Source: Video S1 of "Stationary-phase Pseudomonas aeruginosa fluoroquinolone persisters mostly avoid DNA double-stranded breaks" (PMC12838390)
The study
The authors treat stationary-phase P. aeruginosa with the fluoroquinolone levofloxacin, remove the drug, and follow single cells during recovery, asking how DNA double-stranded breaks relate to persistence, meaning survival without heritable resistance.

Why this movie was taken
It gives example recoveries of strain PAO1 carrying IPTG-inducible Gam-mScarlet after 1 μg/mL levofloxacin, on nutritive agarose pads. Gam binds double-stranded DNA ends; accumulation at a break appears as a bright focus, as opposed to signal spread through the cell. mScarlet is red but false-coloured green, over a grey transmitted-light image. The file joins several clips, one after another, each showing a different example; the opening clip carries an on-screen text label. The cell of interest is centred and/or boxed. A clock is printed at top left, apparently hours:minutes (format not stated) and apparently restarting with each clip. Scale bar 5 µm.

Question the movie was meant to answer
In each clip, does the cell of interest show a Gam focus, what happens to any focus over time, and what becomes of the cell and any descendants?

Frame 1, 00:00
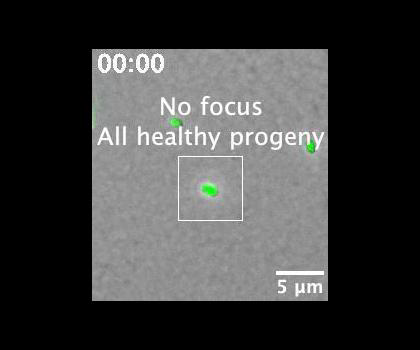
These P. aeruginosa cells are starved, stationary-phase survivors at the start of recovery, with levofloxacin removed and nutrients restored. The boxed cell is a stubby rod only about 2 µm long, as expected of a cell that entered starvation by dividing without much growth.

From other work, levofloxacin traps gyrase and topoisomerase IV on DNA after they have cut both strands. Those trapped complexes can become free double-stranded breaks, often when replication or transcription runs into them. A cell can mend a break by recombination if it has an intact chromosome copy, while SOS induction delays division and often produces filaments. Much of the danger may therefore come after the drug is gone, as growth restarts.

Gam-mScarlet reports exposed DNA ends by gathering on them. In the boxed cell it fills most of the body with no distinct focus, agreeing with the on-screen label, though the bright, near-saturated signal could hide a faint one. Having no focus does not prove the DNA is intact: ends may be too few, shielded by trapped enzyme, or not yet formed. The neighbouring cells also carry the reporter. None has visibly begun to grow, so the label's "all healthy progeny" remains to be shown: will this cell elongate, divide and leave descendants that keep dividing?

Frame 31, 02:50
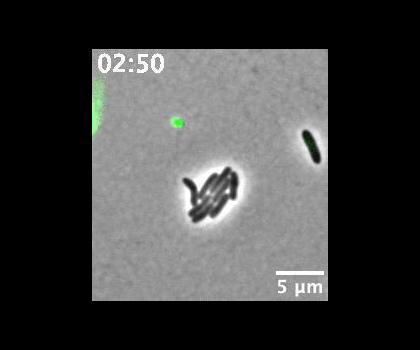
The boxed cell has resumed growth and founded a microcolony. It barely lengthens in the first 20 minutes, reaches nearly 4 µm by 01:10, has four descendants by 02:00 and roughly eight to ten by 02:50. Biomass doubles about every 40 minutes late on, with no filament, so any SOS response did not block division for long. The descendants look like normal rods, supporting the label so far.

Gam-mScarlet remains spread through the cell as it fades, with no compact focus at 01:10, when saturation no longer hides one. The fading is probably dilution by growth with little new synthesis: the non-growing neighbour stays bright, arguing against bleaching as the main cause. By 02:50 the reporter is too dilute to rule out new breaks.

Recovery is uneven. A second neighbour elongates later and is still undivided, dimming as it grows; the non-growing one may be dormant or dead.

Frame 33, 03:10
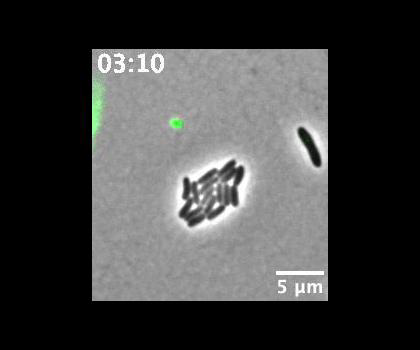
The microcolony is completing another round of division: about eight long rods at 02:50 become roughly 15 or 16 short ones, each about 2 µm, by 03:10. Most divisions fall within these 20 minutes, as expected of close relatives from one recent founder. Total cell area rises by much less than the cell number, because septation is splitting length the rods had already gained. The kinked rod at the colony's edge separates and its daughters swing apart, while others turn side by side as growth and division push them against each other.

No descendant visibly filaments, lyses or drops out, so the lineage seems to be copying and segregating its chromosomes well enough to keep dividing. Reporter dilution still prevents a direct check for breaks.

The late-growing neighbour lengthens from just under 4 to about 4.5 µm, dimming further without visible constriction. A longer lag or an SOS division delay could explain this. The bright, stubby neighbour still does not grow.

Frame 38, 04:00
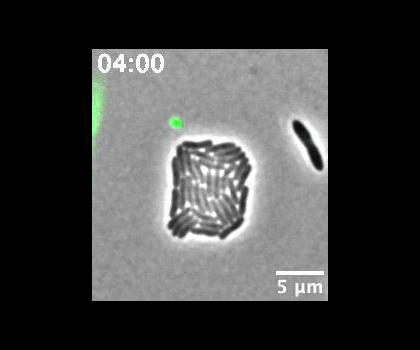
The lineage completes another cycle of growth and division, reaching roughly 30 cells. The short daughters lengthen until about 03:30, most divide over the next 10 to 20 minutes, and the new cells are elongating again by 04:00. Colony area grows about 2.5-fold in 50 minutes, so the roughly 40-minute doubling holds. Divisions remain loosely in step, and no descendant visibly filaments, stalls or lyses. The paler colony interior is probably a phase-contrast effect, not dying cells. This sustained growth is good evidence that any founder damage was repaired or tolerable, though the reporter stays too dilute to show breaks.

Rods growing against one another form side-by-side patches, while many outer cells lie along the colony edge.

The late neighbour reaches about 5.5 µm and narrows near midcell from about 03:40, probably the start of its first septation. That hints at a delayed division, but a narrowed waist does not show that the cell can finish dividing, and no separation is visible. The bright, stubby neighbour still does not grow.

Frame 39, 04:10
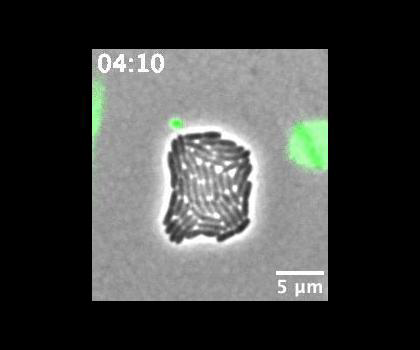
The late neighbour has probably lysed before completing its first division. At 04:00 it is a dense, phase-dark rod narrowed near midcell; ten minutes later a paler rod-shaped remnant lies inside a bright cloud several micrometres wide, and its phase halo is gone. Such sudden spread fits explosive release of cell contents. In other work, SOS in *P. aeruginosa* can switch on pyocin genes and their Lys endolysin, causing explosive lysis (PMC4834629), and PAO1 lacking RecA lengthens under levofloxacin but does not lyse explosively (PMC10896071). Unrepaired levofloxacin damage is therefore a plausible trigger, though not shown. The cloud outshines what this cell's diluted Gam-mScarlet should supply, so its source is unclear; overlapping out-of-focus fluorescence remains possible. It is not a Gam focus.

The founder's colony is unaffected: its rods elongate and some outer ones look constricted, with colony area growing roughly 15–20%, in line with the 40-minute doubling. The stubby neighbour remains bright and does not grow.

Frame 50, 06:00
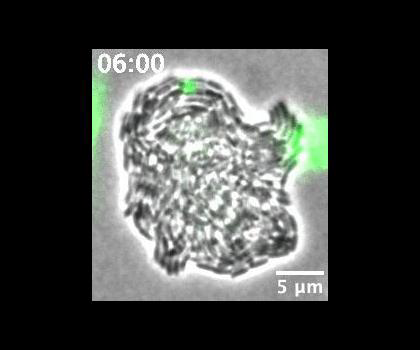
The founder's lineage keeps multiplying and is probably changing from a single sheet into a partly stacked microcolony. Dark, overlapping rods first appear inside it at 04:20, and by 06:00 the interior rods overlap and blur. Colony area rises threefold in 110 minutes, less than a 40-minute doubling predicts; stacking could hide some growth, but slower growth is also possible. Rods push outward as aligned rafts at the corners, and the upper edge rounds out between 05:20 and 05:40. Crowding could drive this, perhaps helped by type IV pilus twitching. No filament or lysis is evident, although stacking now hides individual fates. Faint interior Gam-mScarlet signal is not a resolvable focus.

The bright, stubby neighbour is carried several micrometres outward and enclosed by the colony's outer ranks without growing; its dimming from about 05:10 to 05:30 reverses, probably reflecting a focus change.

The other neighbour's cloud lasts over an hour with little spread, which weakens my free-release reading; trapped material or a swollen cell body fits better. Descendants overlapping it by 06:00 probably borrow its signal.

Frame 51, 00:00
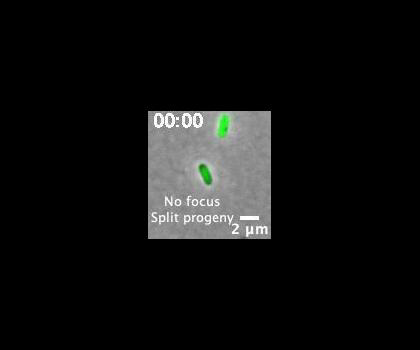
A new clip begins with a different PAO1 survivor, again at the start of recovery, so nothing here continues from the previous colony. The centred cell is a short, intact rod, about 2.4 µm long, with no visible constriction or sign of growth. Its Gam-mScarlet is dimmer than in the first founder and its neighbour, probably because reporter expression varies from cell to cell. Without saturation, "no focus" is easier to judge: the signal fills the cell body, fading toward the poles, with no compact spot. Too few ends, or ends still shielded by trapped topoisomerase, could still be missed.

"Split progeny" presumably means that descendants will have different fates, some multiplying and others stalling or dying, though nothing shows this yet. One possible cause is unequal inheritance: if only one chromosome copy carries damage, or breaks appear once replication restarts, division could give one daughter a sound genome and the other a broken one. The test is whether sister lineages diverge after the first divisions.

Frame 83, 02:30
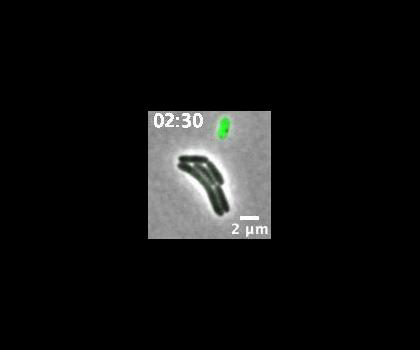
The founder has resumed growth with little lag, and its two daughter lineages now seem to be diverging. By 00:40 it is nearly 4 µm long, pinched and kinked at midcell, sooner than the first clip's founder reached that length. By 01:40 the sisters lie side by side: one has divided into two short rods, while the other is a continuous rod of about 4 µm. By 02:30 the first lineage has probably reached four cells, and the other appears to be one curved rod about 7 µm long, although a tight septum could be missed.

Total cell length doubles about every 50 minutes, so the long sister is growing but failing to divide. SOS-induced division block is a plausible cause, fitting unequal damage between the daughters' chromosomes, but neither is shown.

Gam-mScarlet shows no focus at 00:40, then fades in both lineages, probably by dilution, leaving later breaks hard to exclude. The bright neighbour does not grow.

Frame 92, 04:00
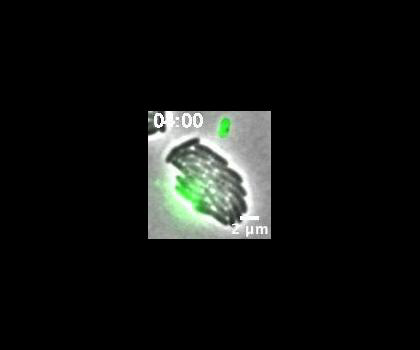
The undivided sister has probably lysed while its sister lineage keeps multiplying, giving the split outcome the label promises. Until 03:20 that sister stays one continuous filament along the colony's edge, growing only from about 7 to 8 µm. By 03:30 its outline is gone, the edge is a row of short-rod ends, and a bright cloud 4–5 µm wide lies beside it. Loss within ten minutes after failed division fits unrepaired damage, with SOS-driven Lys endolysin a possible executioner, though neither is shown.

The other lineage grows from about four cells to probably more than 20 by 04:00, with no visible filament. Its rods fill the space the dead sister occupied.

A second cloud at a cell's disappearance strengthens the lysis reading for the first clip, though its brightness remains unexplained. By 04:00 the colony has grown over much of this cloud, and the rods lying in it look bright while total signal there does not fall. They probably overlap the debris or carry it on their surfaces, so they are not evidence of Gam foci. The stubby neighbour still does not grow.

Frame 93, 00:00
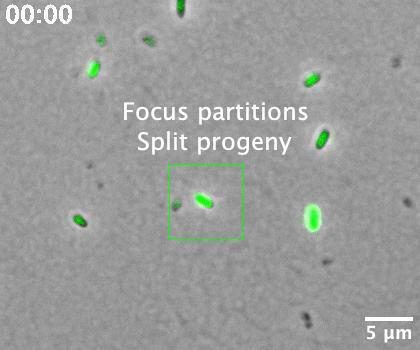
A third survivor is shown at the start of recovery, unrelated to the previous colony. The boxed PAO1 cell is a short, intact rod about 2.4 µm long, with no visible constriction or growth. Gam-mScarlet fills most of its body at near saturation, so the focus named on the label either has not formed or is hidden in the diffuse signal.

"Focus partitions" presumably means that a cluster of Gam-bound DNA ends passes to one daughter at division. That would directly test the unequal-inheritance idea left open by the last clip: the daughter without the focus should multiply, and the one with it should filament, stall or die. One caution is that Gam, in other work, shields ends from RecBCD, so a marked break may persist partly because Gam is bound there.

Neighbouring cells differ widely in reporter level, as expected if expression is uneven. The small, faint body beside the founder may be a dead remnant.

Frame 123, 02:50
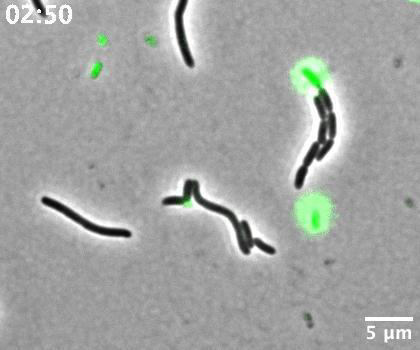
The boxed founder regrows without dividing, then begins releasing short cells from its ends. It reaches about 4.5 µm by 01:10 and is a roughly 10 µm filament by 02:00. A constriction appears near one end at 02:10, and by 02:50 short rods lie there and probably at the other end, flanking a long, bent stretch with no evident septum. This fits an SOS division block lifting where sound chromosomes have segregated while a damaged region stays undivided.

As diffuse Gam-mScarlet dims, a compact spot stands out near midcell from 01:00 to 01:50, most clearly at 01:50, and is probably the labelled focus. The last local signal, at 02:20, lies in the undivided middle, as expected if the ends divide away from the focus. It is then lost, so its inheritance is unproven; the bright spot beside the filament is the old remnant.

Neighbours show both extremes. One carries an obvious focus until 02:10, grows slowly, and by 02:20 has probably lysed within a bright cloud. Another, without an evident focus, reaches about 9 µm undivided, then splits into seven or eight rods within 50 minutes, so filamentation can be a recoverable delay. The saturated neighbour's cloud spreads without any growth, so cloud formation does not require failed division.

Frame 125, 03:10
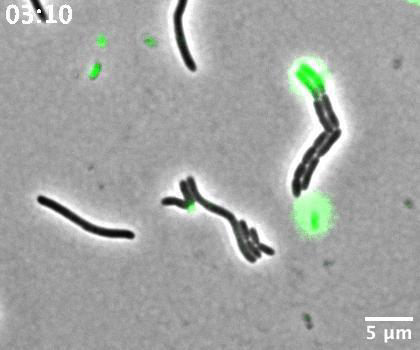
The founder keeps releasing short cells from both ends while its long middle remains undivided. At one end, the short rod folded against the filament swings away by 03:10, exposing two separate poles and confirming that division had occurred there. At the other, the two short rods become about four, so these early daughters are already dividing again. The intervening stretch, about 10 µm long, still shows no clear septum. This strengthens the picture of division-competent daughters budding from a filament that is still held back, perhaps by remaining damage. A faint trace of Gam-mScarlet lies in that stretch, too weak to call a focus, so partitioning remains unproven.

The separate undivided filament beside it lengthens only about 7–8%, far slower than a 40–50 minute doubling, so its growth as well as its division may be impaired.

In the recovering chain, rods elongate and divide into paired rows. A second bright rod beside the lysed neighbour's remnant is probably a live descendant overlapping or coated by its debris, not one with new breaks.

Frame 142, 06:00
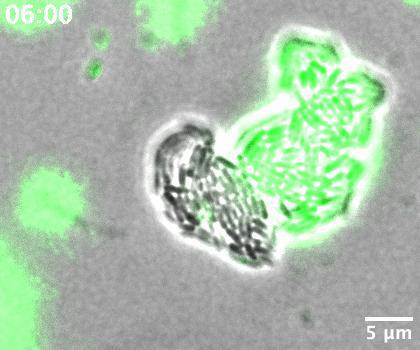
The founder's held-back filament has now resolved into dividing rods instead of lysing. Its middle stretch is still a thin bridge between two clusters at 03:40, has rods alongside by 04:10, and is no longer distinguishable by 05:00; by 06:00 one crowded colony has formed. Its block was therefore a recoverable delay. A Gam-mScarlet speck stays at one colony end from 03:40 to 05:40, hardly shifting while rods around it multiply. It may be the partitioned focus, but I cannot trace it to the early spot, and crowding hides whether its carrier divides.

Three undivided filaments lyse in turn: one farther off by 03:20, the one beside the founder by 03:30 and one at the field's corner by 03:40. Cells with almost no signal become lasting bright clouds within ten minutes, so diluted Gam-mScarlet can hardly supply them. Released DNA bound by some fluorescent molecule is plausible. A related study of levofloxacin-treated PAO1 put propidium iodide, a red dead-cell stain, in its pads (PMC10896071); whether this one did is not stated.

The neighbouring colony multiplies and brightens as it overgrows two clouds, then across its dark half between 05:30 and 05:40, while the touching founder colony stays mostly dark. That suddenness suggests another burst inside the stack; spreading debris is possible. It is not evidence of Gam foci.

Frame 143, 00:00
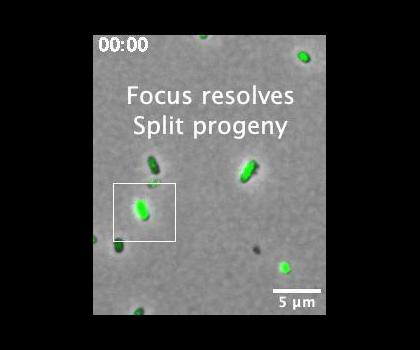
A fourth PAO1 survivor, unrelated to the last colony, is at the start of recovery. The boxed founder is a short, intact rod about 2.4 µm long, with no visible constriction or growth. Its near-saturated Gam-mScarlet would hide a focus, so the labelled one is either masked or not yet formed. Neighbours of similar size carry much less reporter, and the small, faint body between the founder and the nearest one is probably a dead remnant.

"Focus resolves" presumably means that the Gam spot disappears, as expected if recombination rejoins the ends. Dilution of Gam or degradation of the broken DNA could also erase it, so repair is better supported if the spot vanishes faster than the diffuse signal and division follows.

"Split progeny" would then add that losing the focus does not guarantee sound descendants. Damage below detection, faulty repair or new breaks during replication could still doom one lineage.

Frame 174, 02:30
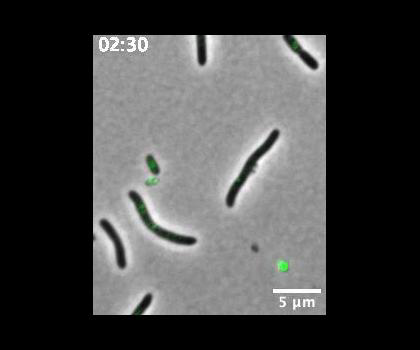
The founder has restarted growth but not division, becoming a curved filament. It reaches about 3.5 µm by 00:50, just over 5 µm by 01:40 and 9 µm by 02:30, with no clear septum. Its biomass therefore doubles about hourly late on while division is held back, fitting an SOS block during repair.

As Gam-mScarlet dims, a small bright spot appears by 01:20 about a third of the way along the cell and remains clear until 02:20, so this is probably the labelled focus rather than a chance speck. By 02:30 it has weakened to faint specks, none clearly dominant. The diffuse signal has fallen too, so repair, dilution and movement out of focus cannot be told apart. The half that held the spot still keeps more reporter. Split progeny cannot be judged before division.

One neighbour also forms a spot near midcell, clearest about 01:20 and no longer distinct by 01:50, yet still reaches about 9 µm undivided. Losing a visible focus therefore does not by itself release division. Another neighbour appears pinched near midcell. The short rod beside the remnant and a bright round cell do not grow.

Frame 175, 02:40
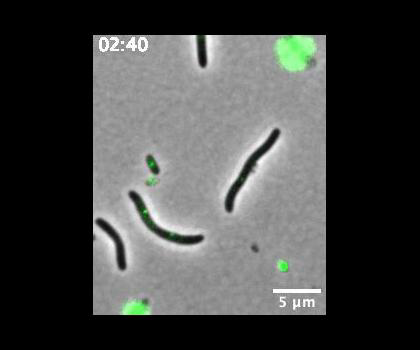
Two neighbours at the edges of the field probably lyse within these ten minutes, while the founder keeps growing as an undivided filament. One was pinched near midcell with its reporter mostly in one half, yet both visible halves vanish together into a bright cloud about 4 µm wide with a dark remnant at its edge. Either the two compartments were still joined or both failed at once, so starting to constrict does not mean a cell has escaped damage. Unrepaired breaks and SOS-driven endolysin remain plausible causes.

The founder lengthens from about 9 to nearly 10 µm, with no clear septum. Gam-mScarlet now shows a small bright spot about a quarter of the way along, near where the earlier focus lay, and a weaker one in the other half. The dimming ten minutes earlier was therefore not the end of the focus, and more than one cluster of ends may now exist. A spot also sharpens in the non-growing short rod, so a shift in focal plane could contribute.

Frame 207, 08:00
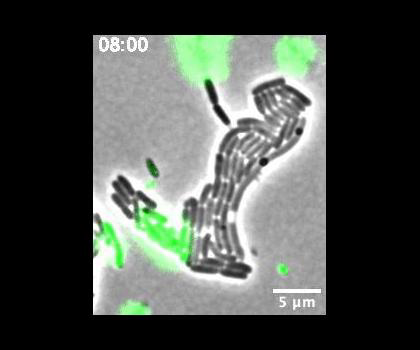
The founder's division block lifts unevenly, and its progeny split: both ends of the filament found multiplying lineages while the middle dies. It reaches roughly 23 µm by 05:20, when constrictions appear. By 06:10 short rods have separated at both ends, flanking a kinked bridge. The bridge bursts by 07:00, and long rods beside it follow by 07:10–07:20, leaving one bright mass. By 08:00 one end has about six rods and the other has built a large colony along the adjacent filament.

Gam-mScarlet spots outlast the diffuse signal: several small ones at 02:50–03:50, then mainly one in the middle stretch from 04:20 to 05:00. It is barely visible at 05:20 and gone by 05:30, as division begins. That timing fits the labelled resolution, but so faint a reporter cannot separate repair from loss of signal. The middle that held the last spot is the part that later dies, so residual damage there is plausible.

Neighbours fail differently. The adjacent filament pales with dark round bodies from about 04:10, then stops lengthening without a cloud, probably leaking or dying intact. Another releases a cloud by 05:20, leaving two short rods that do not grow, so escaping lysis does not ensure recovery. A third filament probably lyses at 05:50, its whole body bright by 06:00.

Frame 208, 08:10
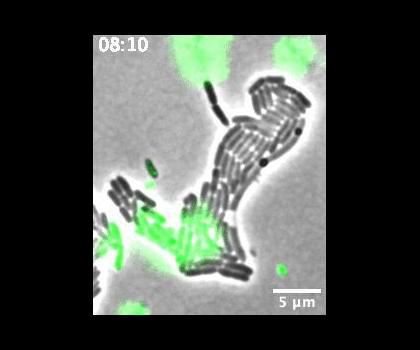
A descendant inside the founder's larger surviving lineage has probably lysed, hours after that lineage resumed dividing. A bright cloud about 4 µm wide appears within ten minutes over rods that were nearly dark, where curved rods and gaps lay near the colony's end. I cannot identify the dead cell among the packed rods. Spillover from the older cloud next to it is possible, but that cloud has not spread similarly here, so a new burst fits better. Lineages that multiply can thus still lose members, perhaps through inherited damage or new breaks during replication that trigger SOS-driven lysis.

Most rods under the cloud keep their outlines, so they are probably overlaid or coated, not newly forming Gam foci. A burst from such dark cells again suggests that released material, possibly DNA, is binding some fluorescent molecule.

Elsewhere growth continues: a rod in the small cluster at the filament's other end separates into two, while the two short rods beside the old cloud still do not grow.

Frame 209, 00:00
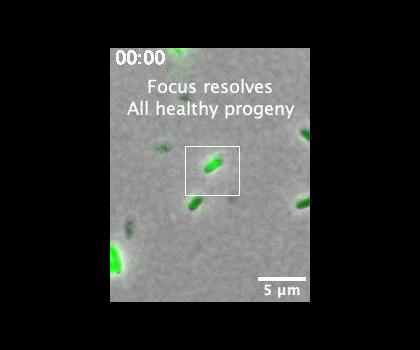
A fifth PAO1 survivor, unrelated to the last colony, is at the start of recovery. The boxed founder is a short, intact rod about 2.4 µm long, with no visible constriction or growth. Its Gam-mScarlet is strongest through the middle of the cell and weaker at the poles. That broad distribution is not a compact focus, so the labelled one is either buried in it or forms later, perhaps once replication restarts.

This founder makes a useful comparison with the previous one, whose focus was also labelled as resolving but whose progeny split. "All healthy progeny" would fit complete repair before the chromosomes segregate, but the spot must vanish faster than the diffuse signal dilutes, and no descendant should stall or lyse.

Several neighbours carry less reporter, and the pale, faint bodies are probably dead or dying cells. A hazy bright patch at the field's edge may be a cell that lysed before imaging began, though out-of-focus fluorescence is possible.

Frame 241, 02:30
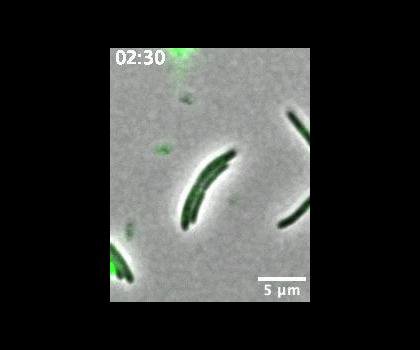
The founder and its nearest neighbour have both resumed growth and come to lie side by side, so this bundle is probably not one lineage. From 00:40 to 01:40 the founder lengthens from about 3 to just over 6 µm and the neighbour from about 2.4 to nearly 5 µm, each doubling in roughly an hour. By 02:30 the outer line of cells spans about 10 µm. A pale notch near the middle of both lines probably marks a septum, but clear separation is not visible. Division is therefore probably delayed, as an SOS block would do, and the progeny cannot be judged yet.

As Gam-mScarlet dims, a compact brighter spot appears in the founder's outer half at 01:10–01:20, away from its contact with the neighbour and about twice as bright as the rest of the cells. This is probably the labelled focus. By 01:40 only a broader patch remains where the two cells touch, and by 02:30 only faint specks. The spot therefore fades before any daughter separates, which agrees with resolution, but dilution and overlap with the neighbour prevent proof of repair.

The cells at the field's edges also elongate, while the pale bodies do not grow, supporting the view that they are dead or inactive.

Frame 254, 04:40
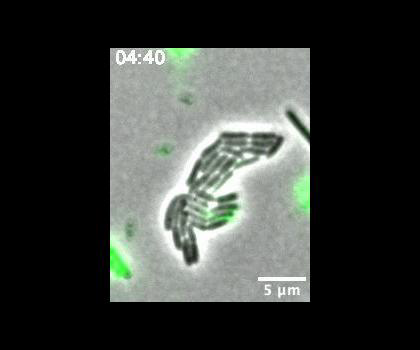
The division delay lifts along the founder–neighbour bundle without death of either whole line, which so far suits the label's healthy outcome. Notches mark both lines by 02:50, and separate rods are evident by 03:10, so the pale junction seen earlier was probably a real septum or cell boundary. The colony buckles as rods elongate against one another, reaching roughly 25–30 cells by 04:40, with area up about fourfold. The two lineages can no longer be told apart.

Gam-mScarlet fades without a traceable focus, so the earlier spot does not visibly return as division proceeds; dilution keeps repair unproven. A bright patch appears suddenly at the lower fold by 03:50, then spans several rods and moves outward with them. It is not a Gam focus in one cell. Its abruptness suggests that one small descendant lysed, of unknown parentage, which would qualify the healthy label; the nearby faint remnant is still separate at that time, but picked-up debris remains possible.

One edge neighbour probably lyses between 03:00 and 03:10, leaving a persistent cloud. Another becomes engulfed by bright material and is probably dying.

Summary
Levofloxacin is known to leave topoisomerase-bound DNA breaks that become dangerous as growth restarts. Repair needs time, and SOS can hold division back while cells keep growing. In all five clips the founder begins as a short starved rod and regrows, and Gam-mScarlet dims, mostly through dilution.

The first founder divides promptly, has about 30 descendants by 04:00 and a crowded, probably stacked colony by 06:00. The second gives unequal sisters: one lineage multiplies, while the other stays a filament and probably lyses between 03:20 and 03:30. The third becomes a filament of about 10 µm by 02:00, releases short cells from its ends by 02:50, and resolves into a colony by 05:00–06:00. The fourth reaches about 23 µm by 05:20; its ends found lineages, but its middle bursts at 07:00–07:20. The fifth, mixed with a neighbour, divides after a delay and contributes to 25–30 rods by 04:40. Several neighbours filament, stall or lyse.

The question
The movie answers this partly. Fates are clearer than foci. In clips one and two no focus is seen, yet all visible progeny thrive in one (00:00–06:00) and one sister lineage probably dies in the other (02:30–04:00), so lacking a visible focus does not ensure healthy descendants. In clip three a midcell spot is visible from 01:00 to 01:50 and its last trace lies in the undivided middle at 02:20; a speck at one colony end from 03:40 to 05:40 may descend from it, but partition cannot be traced. In clip four a spot appears by 01:20, later becomes several, and the last, in the middle stretch, is gone by 05:30 as division begins; that middle dies by 07:20. In clip five a spot at 01:10–01:20 fades before the cells separate, and lineages are then mixed. The labelled resolutions are therefore plausible, but starting saturation, then dilution, means loss of a spot is not proof of repair. SOS and repair are never measured directly.

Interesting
Persistent clouds: nearly dark cells become bright clouds within ten minutes, and these last for an hour or more. Lysis is likely, but the diluted reporter cannot easily supply the signal. Released DNA may bind a fluorescent molecule; a related study used propidium iodide in its pads (PMC10896071), so first check whether a stain was present here. Then film cells without the reporter, add DNase, and delete the Lys endolysin.

Division from filament ends: in clips three and four, short cells separate at the ends while the middle stays undivided; it later divides in one and probably lyses in the other. In both, the last traceable spot in the filament lay in the middle. Ends may receive sound chromosomes first, leaving damage in the middle. I am confident of the division pattern, not the cause. Track labelled chromosome loci, FtsZ and an SOS reporter together.

Late death: by 08:10 in clip four, a new cloud appears within a lineage that had been dividing for more than two hours. A descendant probably lysed, though spillover is possible; clip five may hold a similar event at 03:50. Delayed damage or new breaks could explain it. Use microfluidic single-lineage tracking with replenished Gam and an SOS reporter, against untreated controls.

